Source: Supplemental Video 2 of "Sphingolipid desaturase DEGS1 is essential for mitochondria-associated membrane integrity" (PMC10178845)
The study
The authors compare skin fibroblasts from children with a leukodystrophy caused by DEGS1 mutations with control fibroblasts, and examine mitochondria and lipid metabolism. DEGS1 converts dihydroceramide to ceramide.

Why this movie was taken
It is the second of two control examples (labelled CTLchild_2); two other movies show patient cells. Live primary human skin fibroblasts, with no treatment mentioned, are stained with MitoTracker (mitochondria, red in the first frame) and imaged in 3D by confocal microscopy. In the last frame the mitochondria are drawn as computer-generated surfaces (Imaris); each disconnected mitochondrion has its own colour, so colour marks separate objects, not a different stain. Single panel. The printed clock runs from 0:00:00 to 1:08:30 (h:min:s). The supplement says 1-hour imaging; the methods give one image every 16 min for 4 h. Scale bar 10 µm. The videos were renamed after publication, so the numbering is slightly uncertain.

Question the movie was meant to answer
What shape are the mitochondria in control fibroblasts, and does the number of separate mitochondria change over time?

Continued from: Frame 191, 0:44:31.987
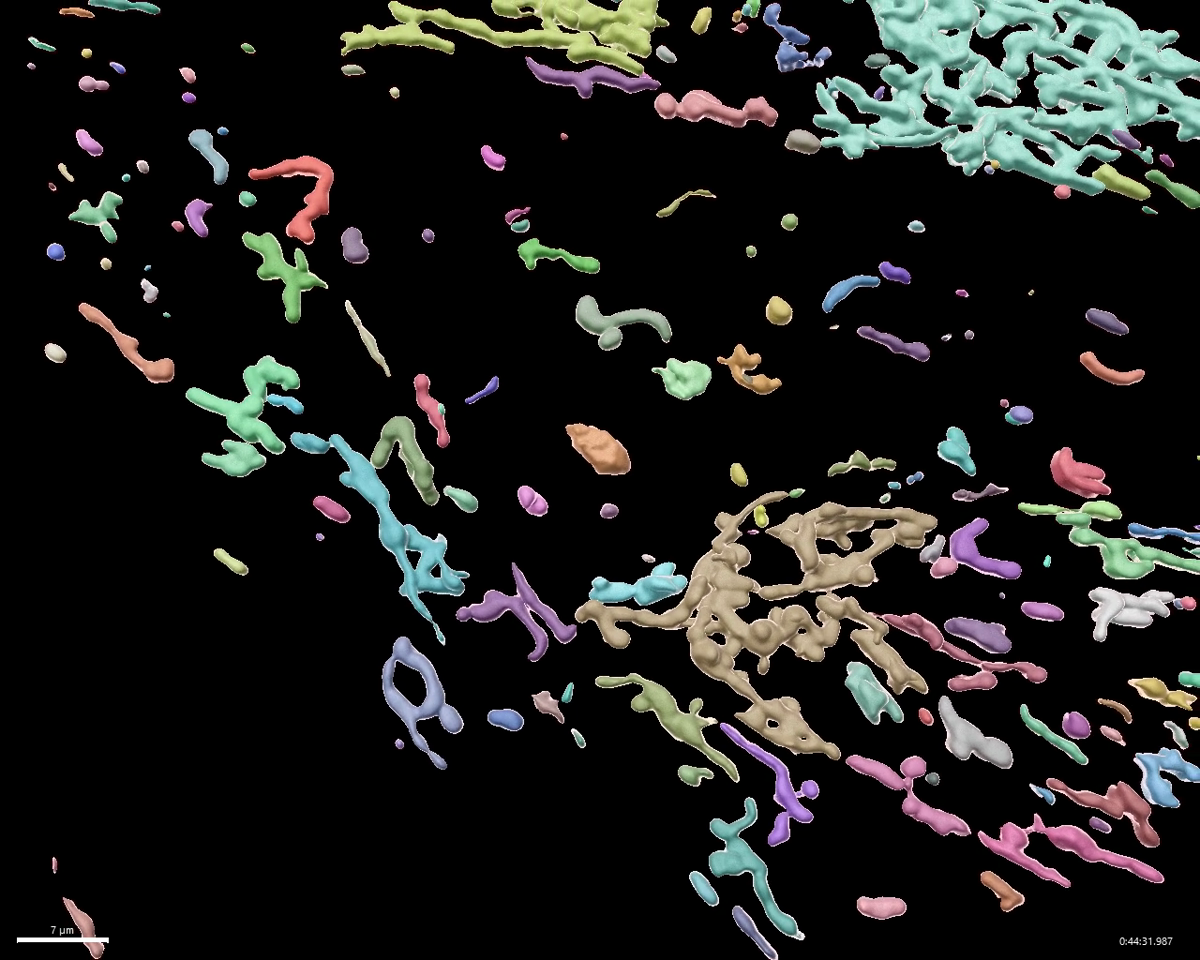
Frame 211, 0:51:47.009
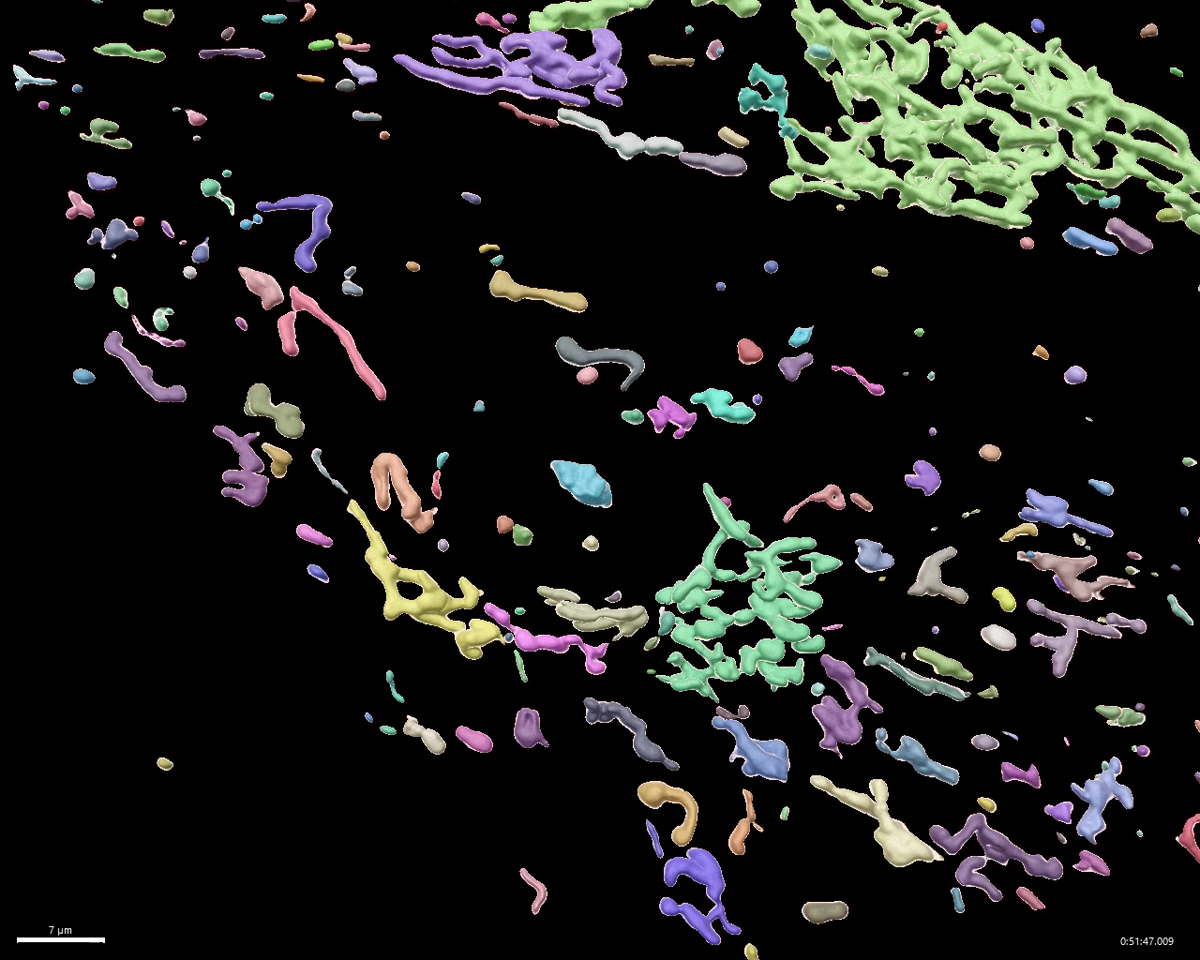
The lower fibroblast's dominant network has broken down further. The fourth stack arrived in one step near the predicted 0:51:20, so this again sums about 17 unseen minutes. The network is now a compact core: it has lost its arm toward the former looped network, and the perforated plate it had gained now appears separate, so that join was brief or was contact merged by the surface rendering. The ring is gone, with short pieces in its place, as division at more than one point could leave.

Fusion probably continues, since a branched mitochondrion at the cell's far side now appears joined to the needle-like tubule beside it. Nearer the nucleolus candidate, a curved mitochondrion keeps its shape while its attached bulb is now a separate dot, consistent with peripheral fission.

Separate pieces in this view rise from about 108 to 132, so local net fragmentation gains support, though their total drawn area falls by about 17% and light stress or dimming below threshold could contribute. The upper fibroblast's largest network stays highly connected. Its smaller neighbour beside the nucleus has apparently divided, and the upper part now carries the large network's identity, so one piece may have been lost to division and gained by fusion at once.

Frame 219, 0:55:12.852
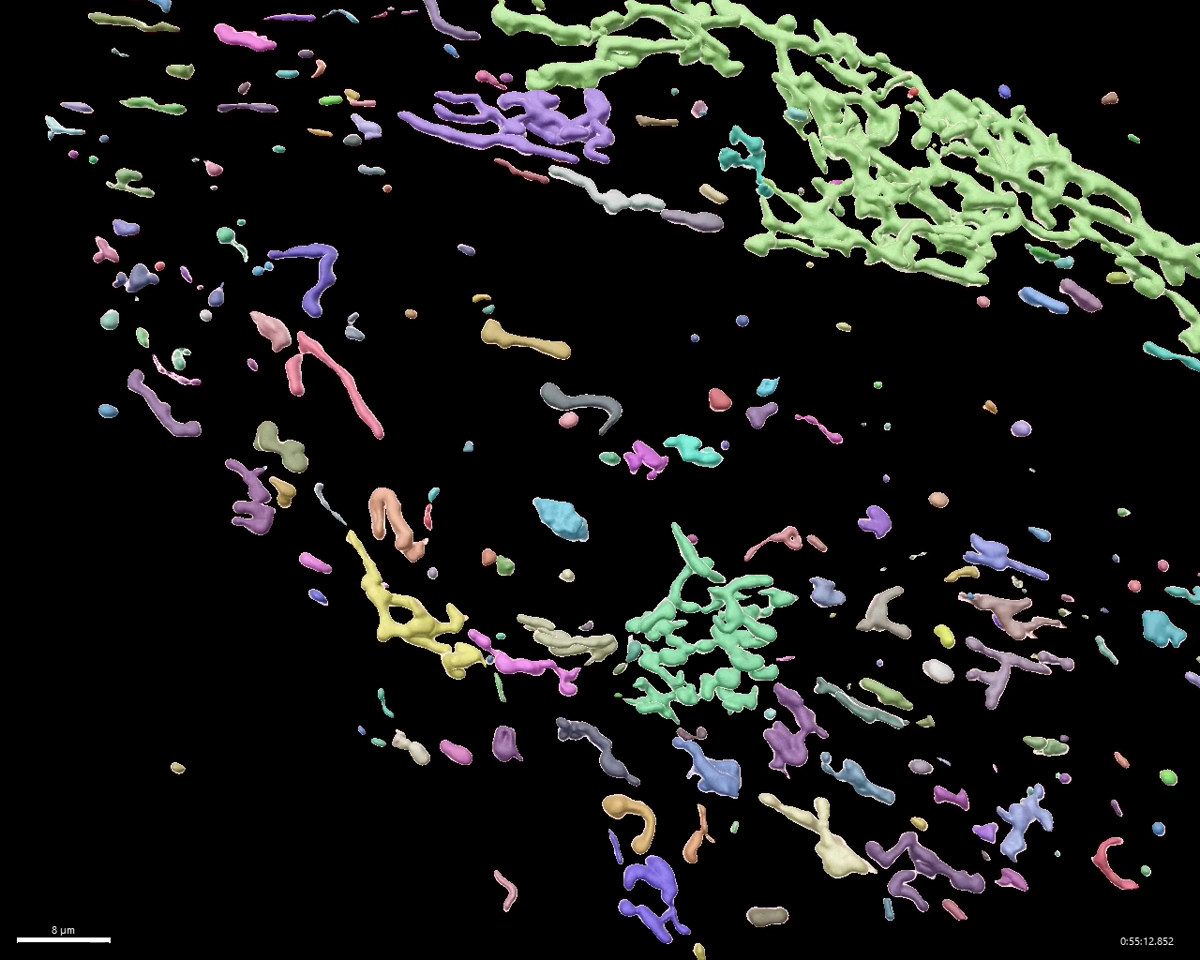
The mitochondria show no fusion, fission or transport from 0:51:47 to 0:55:13. The lower fibroblast's compact core keeps every branch, and even the smallest dots hold their places, so the fourth stack is probably still being held. The unchanged count says nothing about fusion-fission balance. Mitochondria appearing at the margins come into view as it widens; they are not new division products.

The wider view reveals more of the upper fibroblast's dominant network, which continues from the tapering process around the far side of the probable nucleus. The first stack showed several separate branched mitochondria around the nucleus, so some may have joined this network by fusion, though tubules merged by the surface rendering could look the same. Both cells share the same dye and light exposure, so the lower cell's breakup probably reflects a difference between cells, such as in light sensitivity or staining brightness, and should not be taken as the control behaviour in general. The next stack is due near 1:08:30, when the clock ends.

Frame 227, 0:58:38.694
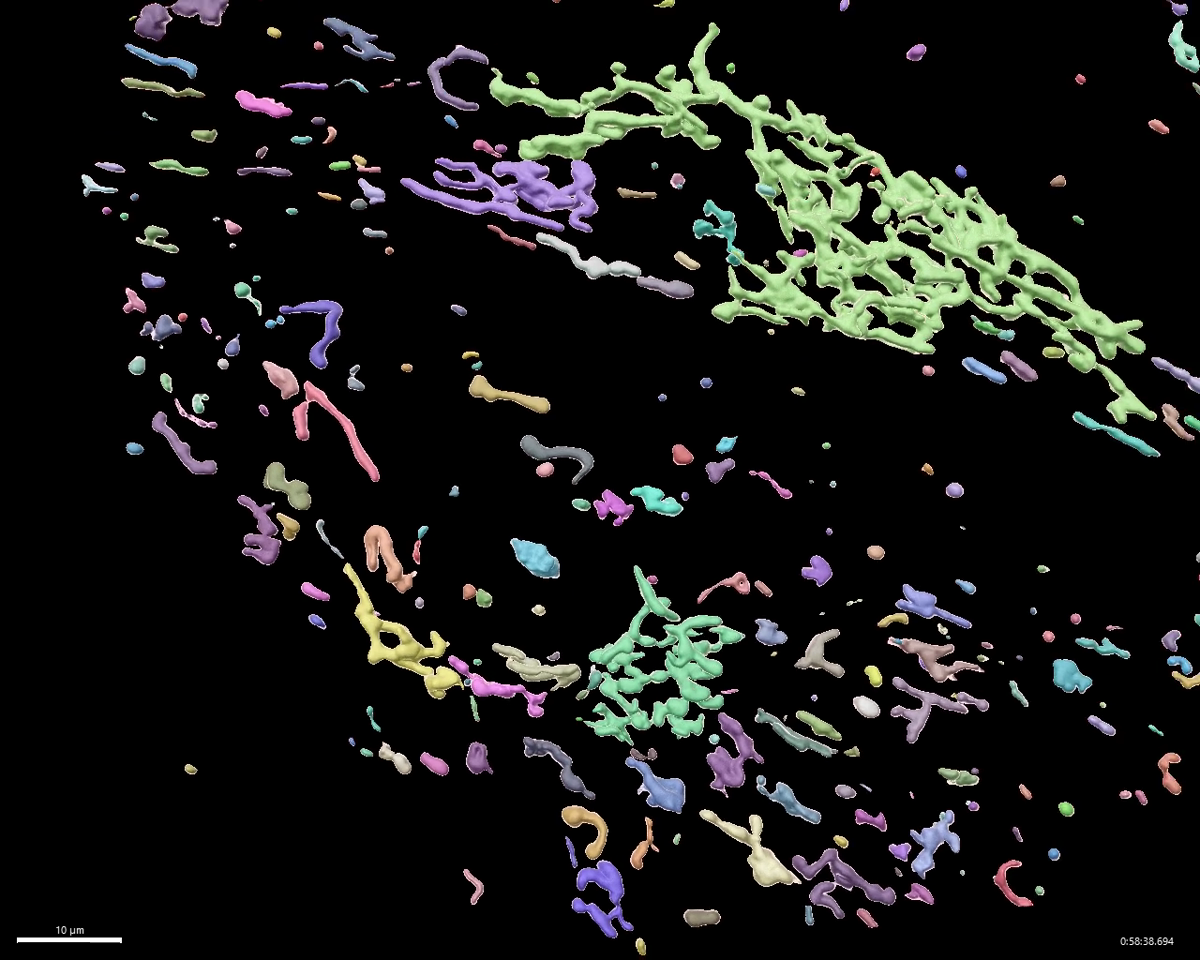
The mitochondria show no fusion, fission or transport from 0:55:13 to 0:58:39. The upper fibroblast's network keeps every loop, the lower cell's core keeps its branches, and the smallest dots hold their places, so the fourth stack is probably still being held. Mitochondria entering at the margins are uncovered by the widening view.

That view now shows where the upper network ends. It stretches roughly 70 µm, from around the nucleus to a few open tips in the tapering process, where separate rods lie beside and beyond it, roughly along the same axis. Even this highly connected cell therefore keeps some separate mitochondria toward its process. In other cells, small peripheral mitochondria are often more readily transported, and here the process's microtubules probably align them. One network can thus hold most of a cell's mitochondrial mass yet count as one object beside many tiny rods, so the pooled count mainly reflects small pieces and hides the difference between these two cells.

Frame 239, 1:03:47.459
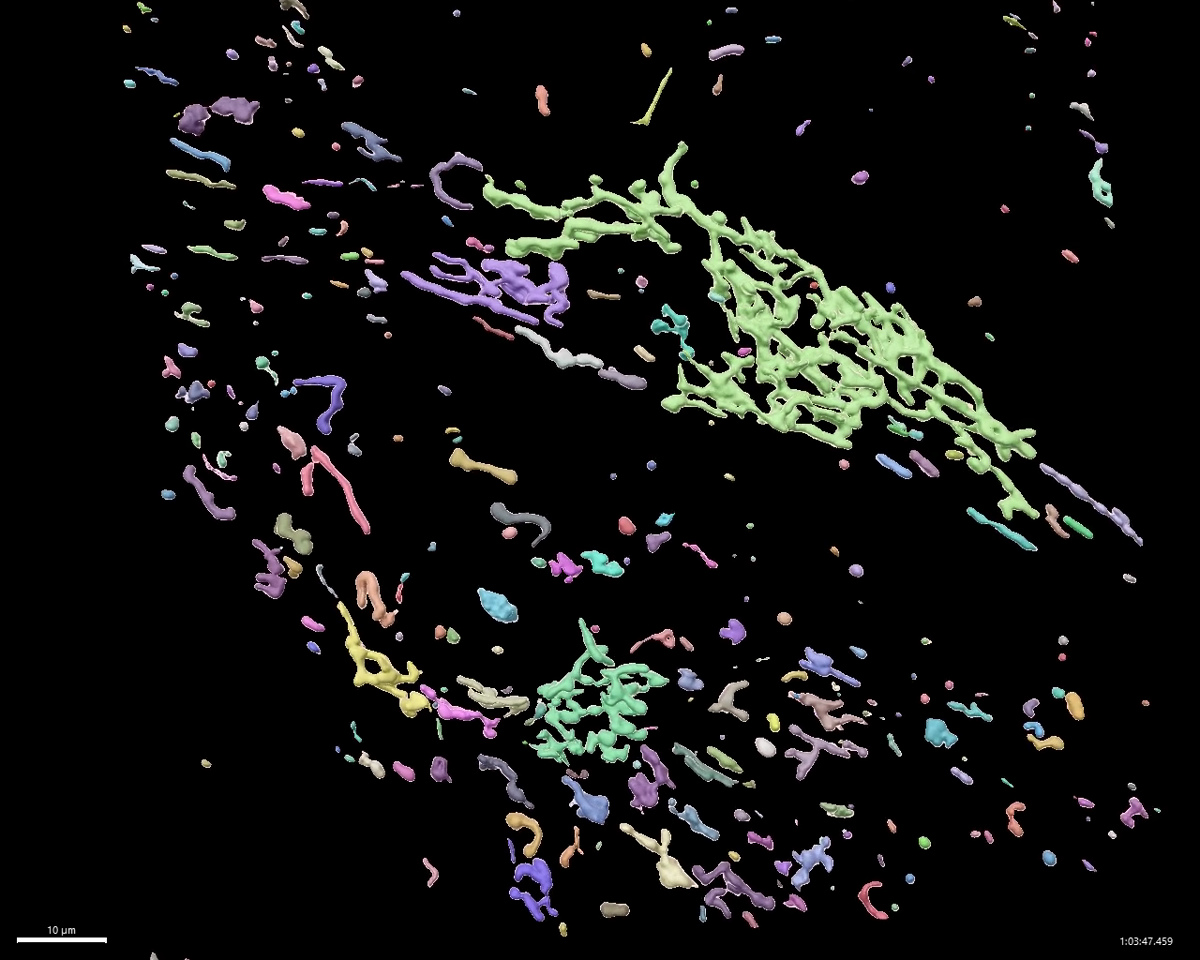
The mitochondria show no fusion, fission or transport from 0:58:39 to 1:03:47. The upper fibroblast's network keeps every loop, the lower cell's core keeps its branches, and the smallest dots hold their places, so the fourth stack is probably still being held. Mitochondria appearing at the margins are uncovered by the widening view.

One separate mitochondrion, cut off by the frame before, is now seen further: a slender, beaded tubule just beyond a network tip, along the same axis. It runs for at least 14 µm before apparently meeting the edge of the imaged field, so its far end is unknown. The small peripheral rods therefore have at least one long tubule among them. The process probably extends past both the network and the field, with microtubules aligning the two. The tubule may have divided from the network or never joined it; a dim link below the surface threshold, or a join outside the field, is also possible.

Short pieces also lie far beyond both networks, some perhaps in other cells whose borders are unstained, so a whole-field count may pool more than two fibroblasts.

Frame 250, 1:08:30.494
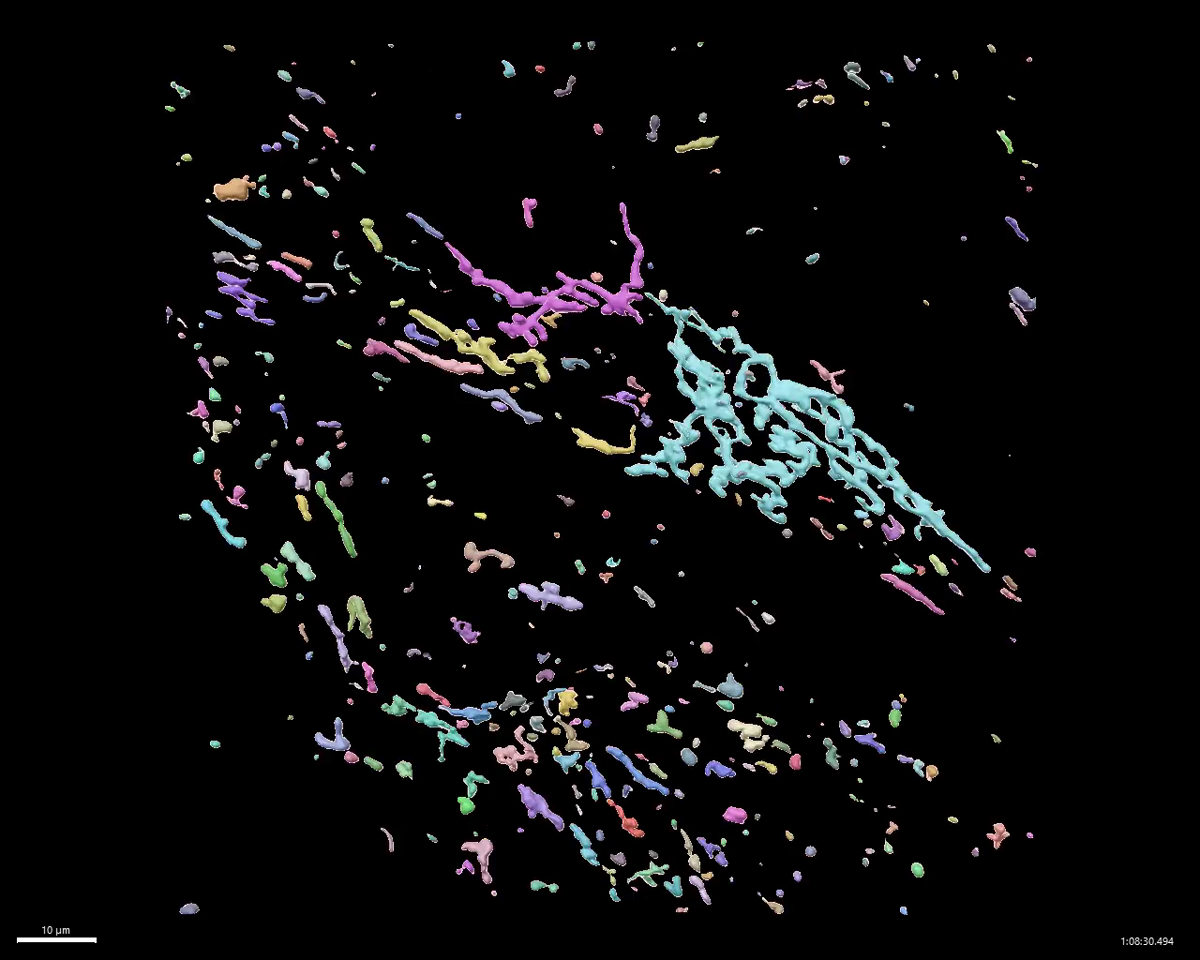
The upper fibroblast's network has now split as well, and the lower one's compact core has broken into many short pieces. The fifth stack arrives on schedule, so about 17 unseen minutes are summed. The upper cell's perinuclear arm is now a separate branched mitochondrion, much as separate pieces lay there at the start, and the remaining network has wider gaps and fewer cross-links. Fission outpacing fusion would do this. Fusion may continue: part of the slender tubule beyond the network's tip now seems to belong to a long extension into the process. The upper cell's mitochondria have also shifted together by about 1.5 to 2 µm toward the neighbouring cell, as a small movement of the cell would cause.

Dimming is a strong rival explanation for this last step. The nucleolus candidate, which cannot undergo mitochondrial fission, becomes ragged and shrinks from about 11 to 6 µm², the total drawn area falls by about a fifth, and the upper tubules look thinner. Many fragments of the lower core still lie along its former outline, as they would if faint links had dropped below the surface threshold. Separate outlines rise from about 290 to 330 across the field, but bleaching, light stress and true fragmentation cannot be separated here, so this control's baseline count is not clearly stable.

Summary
In fibroblasts, mitofusins and OPA1 fuse mitochondria, DRP1 divides them and motors carry them along microtubules. At 0:00:00, both main cells hold a large branched network alongside many rods and dots. The displayed mitochondria stay identical between updates, so the movie really offers five stacks, near 0:00, 0:17, 0:34, 0:51 and 1:08, each change summing about 17 unseen minutes. By 0:17:13 the lower cell's network has lost its long peripheral arm while neighbouring tubules have apparently joined, so fission and fusion probably coexist. By 0:34:28 that joined tubule is in pieces, by 0:51:47 the main network is a compact core, and by 1:08:30 only short pieces remain. The upper cell's largest network stays extensively connected throughout: it takes in a perinuclear arm by the 0:51 stack, and that arm is separate again at the end, as pieces there were at the start. The movie does not show DRP1 or mitofusins directly.

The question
Partly. The shape is clear at 0:00:00: these control mitochondria are mixed but largely tubular, with branched networks around the probable nucleus and into a process, and rods and dots toward the periphery. The number of separate objects rises. At matched magnification, separate outlines across the field go from about 235 (first stack) to 290 (fourth) and 330 (fifth); touching objects merge in such a count. Up to the fourth stack the rise around the upper cell is nil, while the lower cell's region goes from about 100 to 135. Over the same time the total drawn area falls by 27%, then 42%, so bleaching is a serious rival to fission. The first change is the most convincing as real remodelling, because the suspected nucleolus does not shrink and tubules join as well as break. The last is the least convincing, because that nucleolus loses nearly half its area. The drawn area also falls in the other control movie (24%, outlines about 240 to 290) and, less, in both patient movies (roughly 10%), so dimming is probably general but is strongest here, and fragment counts should not be compared between these movies without allowing for it.

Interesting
1. Neighbouring cells differ: the lower network collapses into fragments while the upper keeps a large one. The cells may differ in metabolic state or light sensitivity, or just in staining; red MitoTracker is phototoxic under strong light, where it makes mitochondria swell and round up (PMC8161535), but the upper tubules look thinner here. The difference is clear, its cause is not. Test: count per cell with a potential-independent mitochondrial reporter, varying light dose.

2. One mitochondrion appears to change from a V (0:00 and 0:17) to a ring (0:34 stack), which is gone by 0:51. In other cells, rings can accompany oxidative stress or depolarization, but ordinary fusion or touching tips could also make one. Moderate confidence in the shape change, low in the mechanism. Test: faster, super-resolved imaging with potential and ROS sensors, and photoactivatable matrix GFP to show continuity.

3. One hook-shaped mitochondrion in the lower cell's periphery is recognizable in the first four stacks (0:00 to 0:51) while neighbours reorganize; at 1:08 only a short rod and small spots lie along its path. It may be tethered to ER or cytoskeleton. Its persistence is convincing; tethering is a guess. Test: co-image ER and microtubules, then perturb each.

